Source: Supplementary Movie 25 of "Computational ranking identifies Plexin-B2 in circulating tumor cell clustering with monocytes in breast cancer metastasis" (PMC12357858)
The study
The authors work on human breast cancer cells and the transmembrane protein Plexin-B2 (PLXNB2, PB2). They test whether it, and semaphorin ligands such as SEMA4A on monocytes, have any role in how tumor cells associate with each other and with blood cells.

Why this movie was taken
It is one of four conditions of a co-culture assay (tumor cells control or PB2 knockout, monocytic cells with control or SEMA4A siRNA). Here MDA-MB-231 cells with PB2 knocked out by CRISPR/Cas9 are mixed with THP1 human monocytic cells given control siRNA (siCon). Tumor cells are green (Luc2-eGFP label) and THP1 cells yellow; this colour key is stated for a companion panel and assumed here. The general protocol uses a 1:4 tumor-to-immune cell ratio in non-adhesive PolyHema-coated 96-well plates, imaged in an IncuCyte live-cell imager. Single panel, 6 frames; no clock is printed and the frame interval is not given. Field 1.70 x 1.27 mm; scale bar 300 µm.

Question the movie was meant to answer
How are the two cell types distributed over time in this condition, and does their association with each other change?

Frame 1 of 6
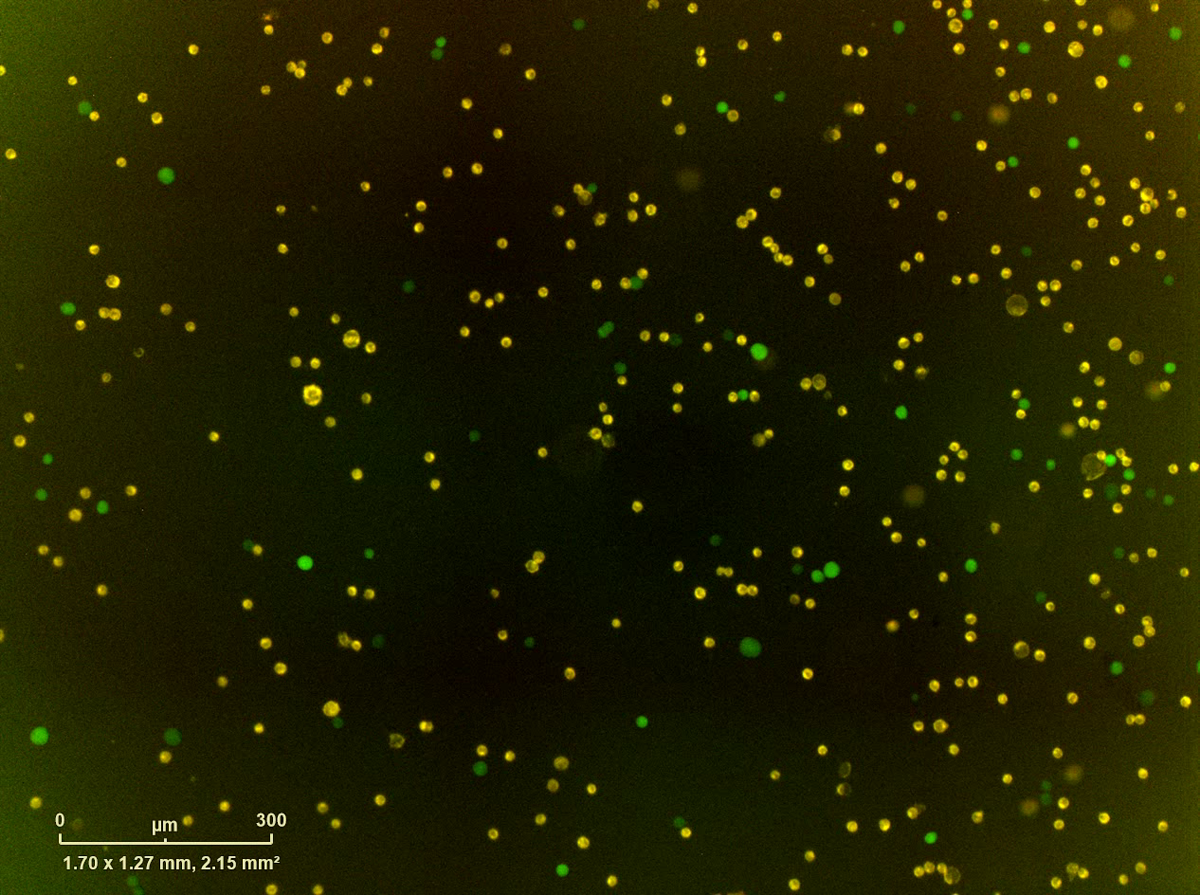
Two cell types have just been brought together without a surface to grip, so any lasting contact must come from cell-to-cell adhesion. The PolyHema coating blocks spreading, and both populations are rounded: MDA-MB-231 breast cancer cells lacking Plexin-B2, identified by eGFP, and the smaller THP1 monocytic cells carrying the second label, between four and five times as numerous (assignment assumed from the companion panel).

Plexin-B2 is a transmembrane receptor for semaphorins, and SEMA4A is among its reported ligands [PMC6337608]. In human stem cells it acts through Rap GTPases to set actomyosin tension and adhesion [PMC8517024]. Here the THP1 cells received control siRNA, so they should keep their SEMA4A while the tumor cells lack this receptor. The test is whether the two types still associate through other molecules.

At this point the culture is mostly dispersed single cells, with THP1 cells denser on one side of the field, probably from uneven seeding or settling. THP1 cells form some pairs and short chains, and a few tumor cells touch THP1 cells, including one flanked by two. Only about a quarter of tumor cells have a THP1 cell next to them, no more than random placement at this density would give, so adhesion is not yet shown. Tumor cells vary in eGFP brightness, reflecting expression or focal depth. A few large, faint THP1-labelled bodies are sharp-edged and may be swollen, dying cells; others are blurred and are probably cells still sinking above the focal plane.

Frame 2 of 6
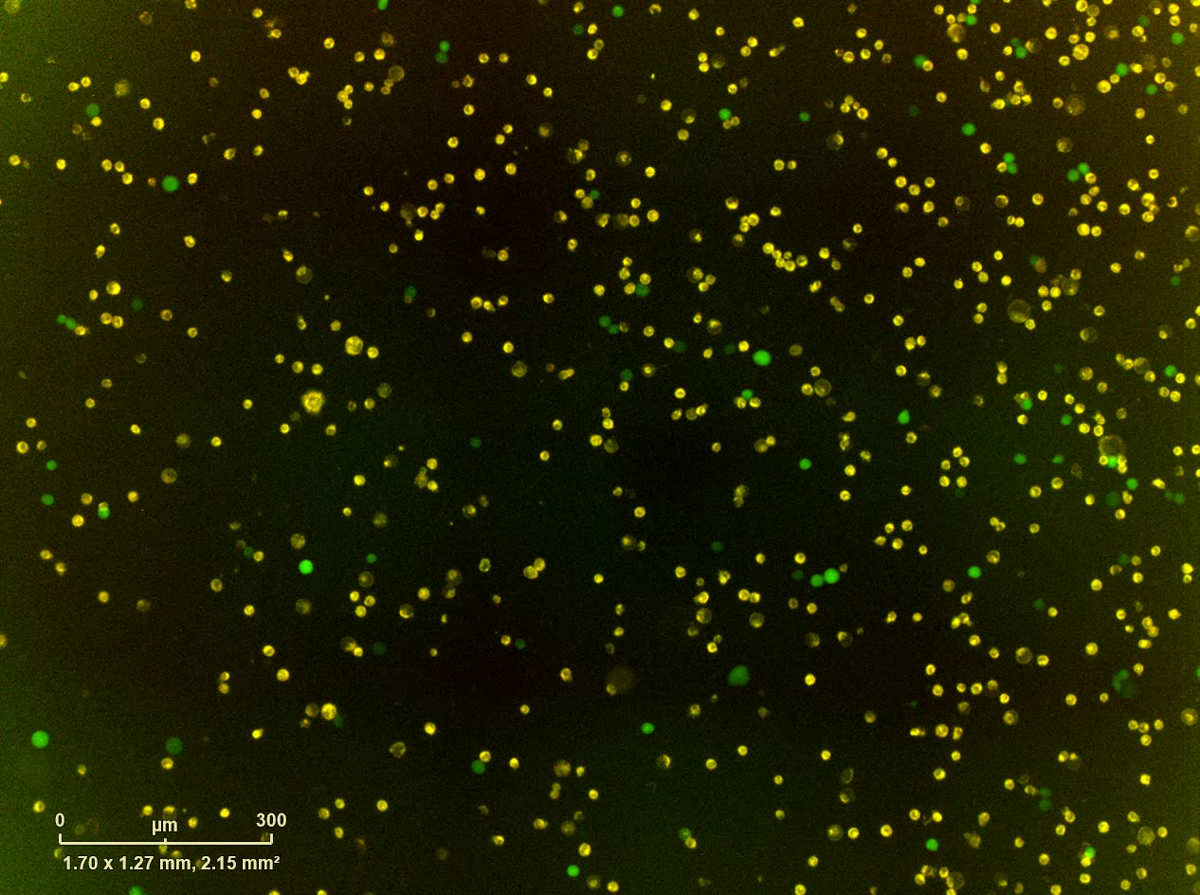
THP1 cells are still settling out of suspension, so the layer is filling faster than cells are finding one another. Their number in view roughly doubles, and many newcomers appear singly in empty areas while groups already present, such as a loose set of five THP1 cells, barely move. Division would instead leave daughters beside their parents, though it cannot be excluded for some pairs. Few tumor cells are added.

One THP1 chain gains members, but crowding alone could explain this. The tumor cell flanked by two THP1 cells keeps both, and the trio bends from a row into a triangle, while a tumor-tumor pair also stays together. Persistence through rearrangement suggests some weak adhesion without tumor Plexin-B2, although immobile neighbours would also stay close. No large mixed cluster has formed.

More THP1 cells are pale and enlarged with label gathered into a crescent, probably swelling or dying; without a viability marker this is a guess.

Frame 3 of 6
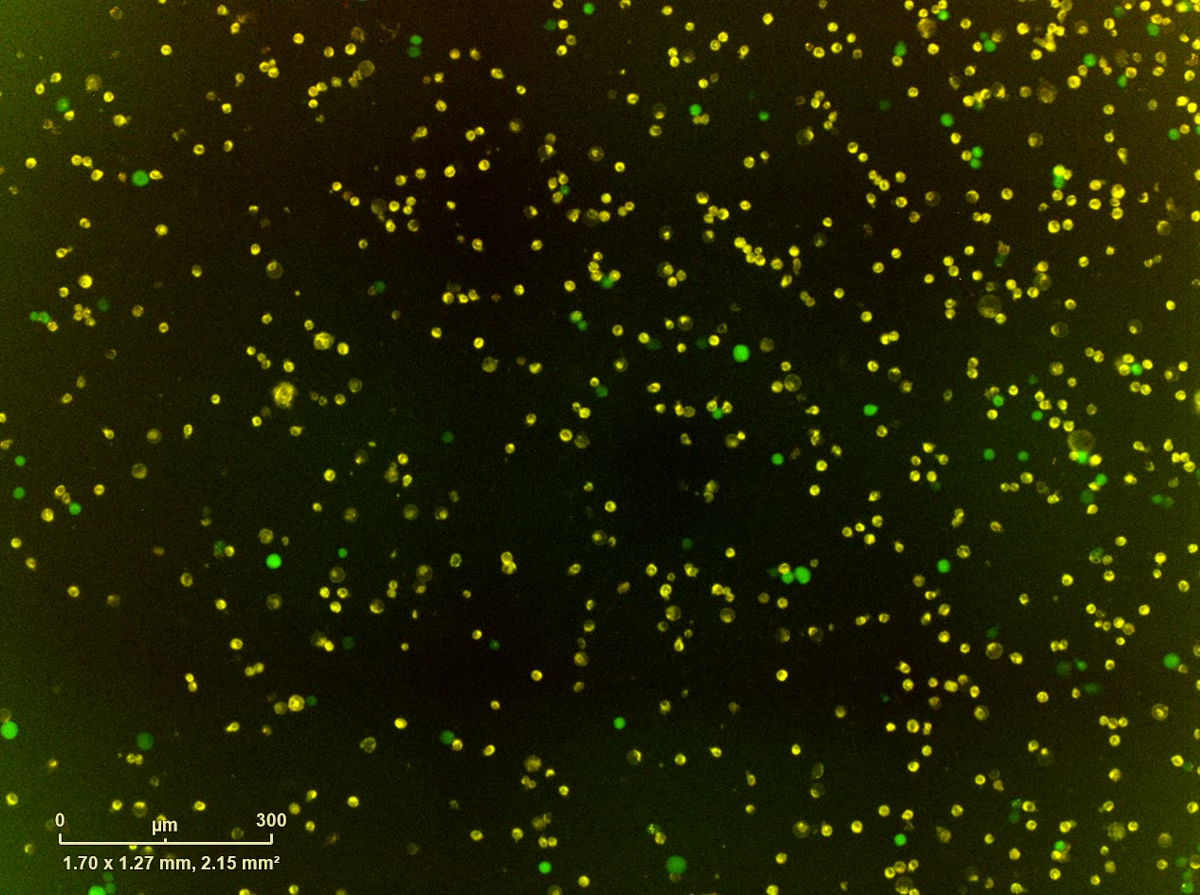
Settling has largely ended, so local cell-cell contact now matters more than new arrivals. Cell density rises only about 5%, and most THP1 cells keep their neighbours; the whole field moves together, which is a stage shift, not migration. Division supplies some of the new cells: a few THP1 cells are each replaced by two smaller ones side by side, and one THP1 pair near the sparse edge becomes a cluster of four small cells. Such groups are born together and need not report adhesion.

A few mixed contacts tighten. Two Plexin-B2-lacking tumor cells and an adjacent THP1 cell draw into a compact, overlapping group. In a trio, the tumor cell shifts from one side of its two THP1 partners to the other without losing them, and another tumor pair keeps its THP1 neighbour. Staying together through such movement makes weak adhesion more likely than simple immobility. Integrins or other adhesion molecules could supply it without tumor Plexin-B2, perhaps with cortical contractility pulling cells closer, but the movie identifies neither.

These contacts spread only slowly. The share of tumor cells with a THP1 cell beside them rises from just over half to about 60%, now above what random placement would give. The loose five-cell THP1 group stays open with a dim eGFP tumor cell at its edge, many tumor cells stay solitary, and no large mixed cluster forms.

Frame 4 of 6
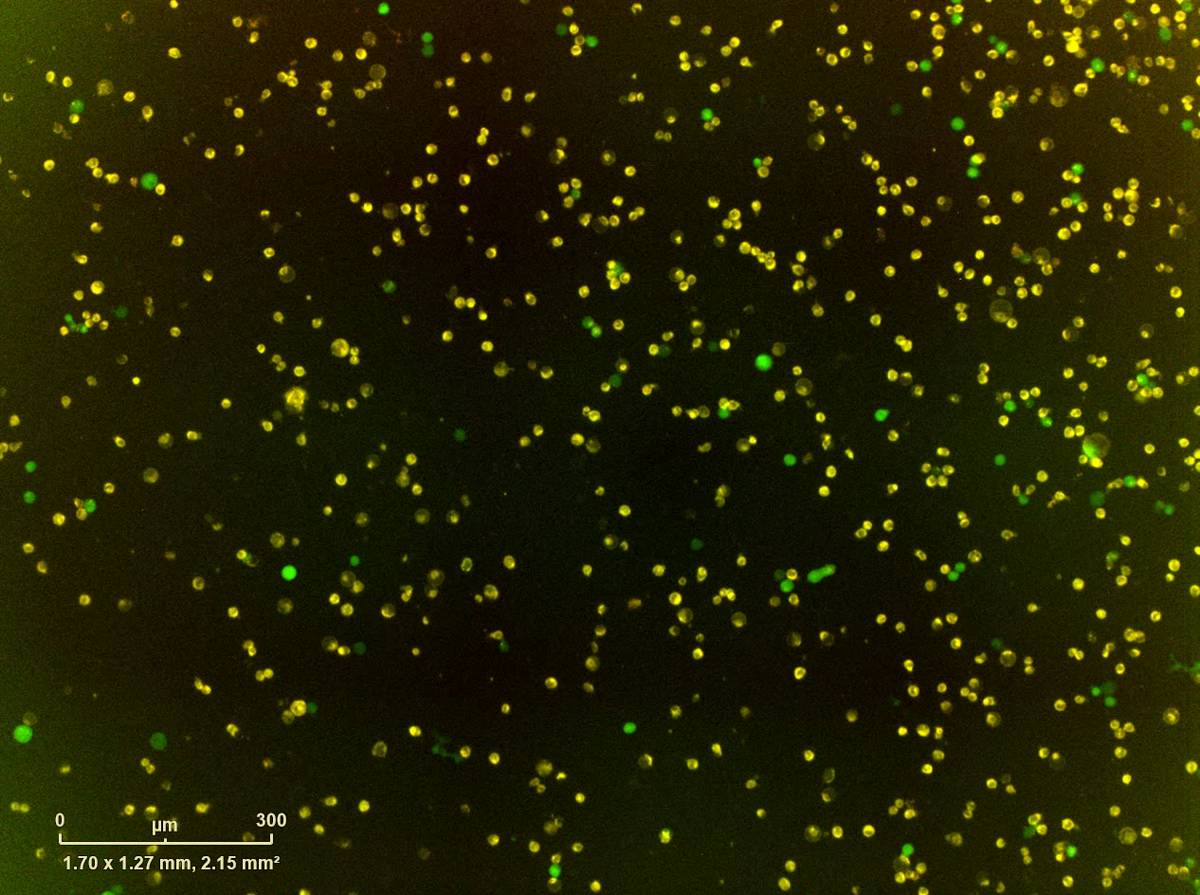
The two cell types now form more small mixed clusters without tumor Plexin-B2, but some of these contacts are reversible. In the loose THP1 five-cell group, four cells have drawn inward around a dim eGFP tumor cell, while the fifth stays apart as an elongated or freshly split pair. Another tumor cell gains a tighter ring of THP1 cells, and near the sparse edge a tumor pair closes on a neighbouring THP1 group. Conversely, two tumor cells overlapping beneath a THP1 cell have separated, each now with THP1 neighbours. Attachment, random motility and repeated release could explain this turnover; directed attraction is not shown. Several THP1 cells now carry short tails, which fits active motility.

One solitary, round tumor cell is replaced by two smaller ones that together hold about the same total eGFP. This is probably a division, so tumor cells still proliferate in suspension and a tumor pair need not mean adhesion.

A bright tumor body has lengthened until its tip overlaps a small THP1 cell that stood clear of it before. It may be reaching for that cell, although two overlapping tumor cells could look the same. Dim tumor cells with irregular extensions could be remodelling or deteriorating. One tumor cell overlaps a swollen THP1-labelled body, though projection cannot establish engulfment. About two thirds of tumor cells now have a THP1 cell beside them, more than chance predicts, but groups remain small and no large aggregate forms.

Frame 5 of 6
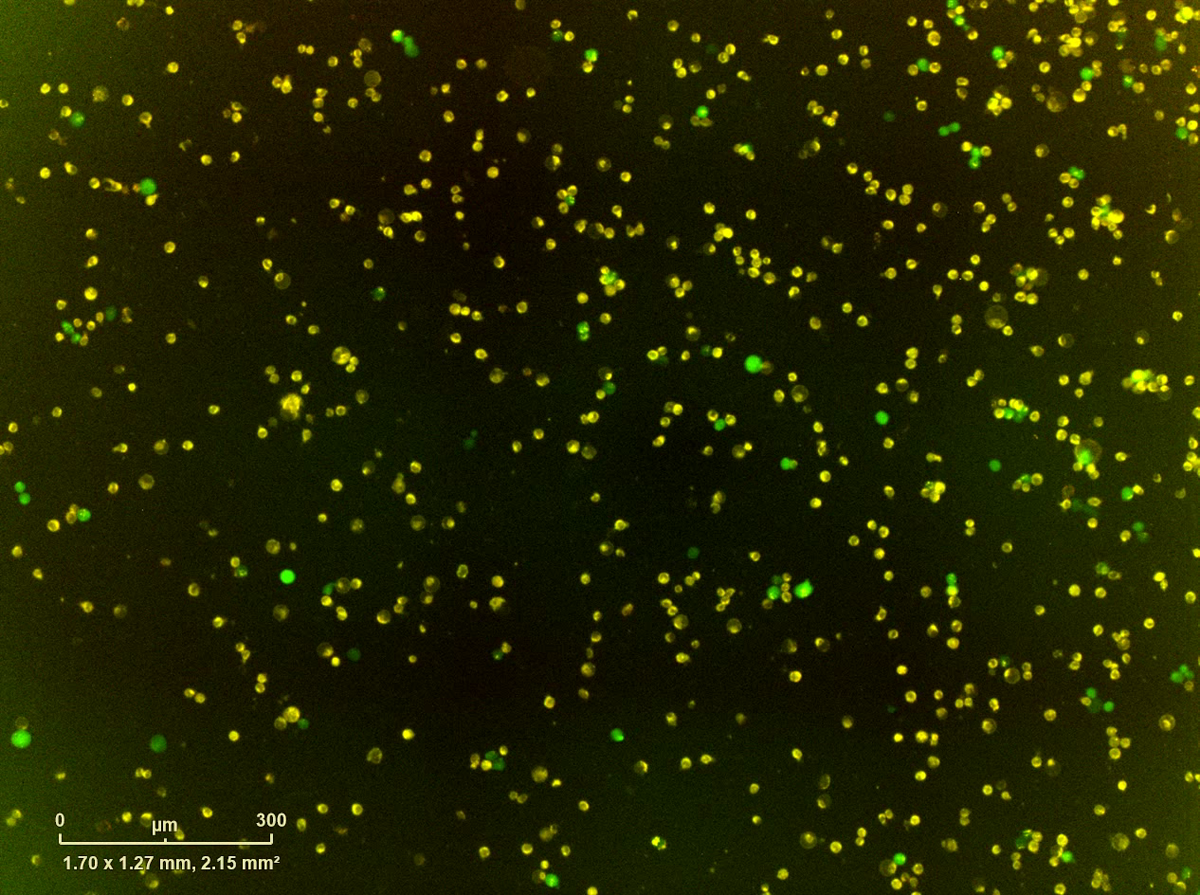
Small mixed groups are now both growing and compacting: bound cells pull closer together, and most of the remaining solitary tumor cells gain THP1 partners. About five in six tumor cells now have a THP1 cell beside them, roughly twice what random placement at this density would give, and mixed groups of five or more cells have about doubled in number. The four THP1 cells around a dim eGFP tumor cell have closed from an open ring into a tight, overlapping clump, leaving the fifth still outside. Nearby, separate tumor and THP1 cells have gathered into one cluster. On the dense side a loose THP1 group has collapsed around eGFP signal, and the tumor cell that lay about 50 µm away with THP1 neighbours is gone from its place, so it probably joined. Cell density has barely changed, and the groups close toward separate local centres, which argues against settling or bulk flow. Cell motility bringing cells together, then strengthening adhesion with cortical contractility, is the likely cause. THP1-THP1 contacts rise much less than tumor-THP1 contacts, so THP1 self-adhesion alone does not explain it.

The elongated tumor body has shortened into a compact, slightly pointed one, and THP1 label now lies over it where its tip had met a small THP1 cell. The tumor cell has probably drawn that cell in against itself; whether it is bound outside or engulfed cannot be told.

Another round tumor cell is replaced by two smaller ones sharing about the same total eGFP, probably a second division. A few tumor cells remain alone, and clusters stay small, about ten or so cells at most. Plexin-B2 on tumor cells is therefore not strictly required for association, but whether its loss weakens it needs the control condition.

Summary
In this non-adhesive culture, lasting groups depend on cells meeting, adhering and pulling together. The movie has no clock and its interval is unknown, so times are frame numbers; frame 6 repeats frame 5, so there are five time points. In frame 1, Plexin-B2-knockout MDA-MB-231 cells and THP1 cells are mostly rounded and dispersed, and their contacts match random placement. By frame 2, THP1 cells in view nearly double (about 310 to 570), most likely by settling. From frame 3 density is almost level (about 600 THP1 cells), and a few mixed contacts tighten or survive rearrangement. In frame 4 small mixed clusters become more common, while other contacts separate. In frame 5 many groups grow and compact around local centres, including four THP1 cells closing around a dim eGFP tumor cell. Rising contact at nearly constant density suggests motility bringing cells together, then adhesion plus cortical contractility; the molecules are not identified. Some tumor and THP1 cells also appear to divide, so not every pair formed by adhesion.

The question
Partly answered. THP1 cells stay denser on one side and spread over the whole field, but tumor cells become increasingly associated with them. The share of tumor cells with a THP1 cell beside them (centres within 24 µm) goes from 28% to about 54, 62, 68 and 83% over frames 1 to 5. Random placement nearby would give about 26% in frame 1 and a steady 40 to 45% afterwards. THP1-THP1 contacts rise much less (31 to 39% from frame 2 to 5). Clusters stay small: only about 14% of cells are in groups of five or more by frame 5, and no large mixed aggregate forms. Association therefore occurs when tumor cells lack Plexin-B2 and THP1 cells presumably keep SEMA4A. In the companion movie with Plexin-B2 and SEMA4A both present, large clusters form and about 60% of cells are in groups of five or more, but roughly twice as many cells settled there, so cluster size cannot be credited to Plexin-B2 from these fields alone. Tumor-THP1 contact exceeds chance by frame 5 in all four conditions. Density-matched replicates are needed. The colour assignment is also assumed.

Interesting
1. A bright tumor cell lengthens in frame 4 until its tip overlaps a small THP1 cell, and in frame 5 it is compact again with THP1 label lying over it. It may extend, bind and draw in a partner, or even engulf it. Moderate confidence in the sequence, low in engulfment; two overlapping tumor cells could contribute. Test with faster confocal z-stacks, a membrane marker and actin inhibition.

2. A bright tumor cell stays beside, then overlaps, a large, faint THP1-labelled body (frames 1 to 5). This could be adhesion to a dying cell, engulfment or simple overlap. Moderate confidence in the proximity, low in engulfment. Test with z-stacks, a viability dye and a pH-sensitive dye.

3. Tumor-tumor pairs can have two origins. Two tumor cells near the sparse edge, apart in frames 1 to 4, come together in frame 5 with no THP1 cell visibly between them, which could be adhesion without Plexin-B2. Elsewhere a single tumor cell is replaced by two smaller ones with the same total eGFP (frames 3 to 4, and again 4 to 5), which is probably division. Moderate confidence in both, low in adhesion. Test by tracking tumor cells cultured alone, with and without Plexin-B2, with a nuclear marker to score divisions, then applying gentle shear.

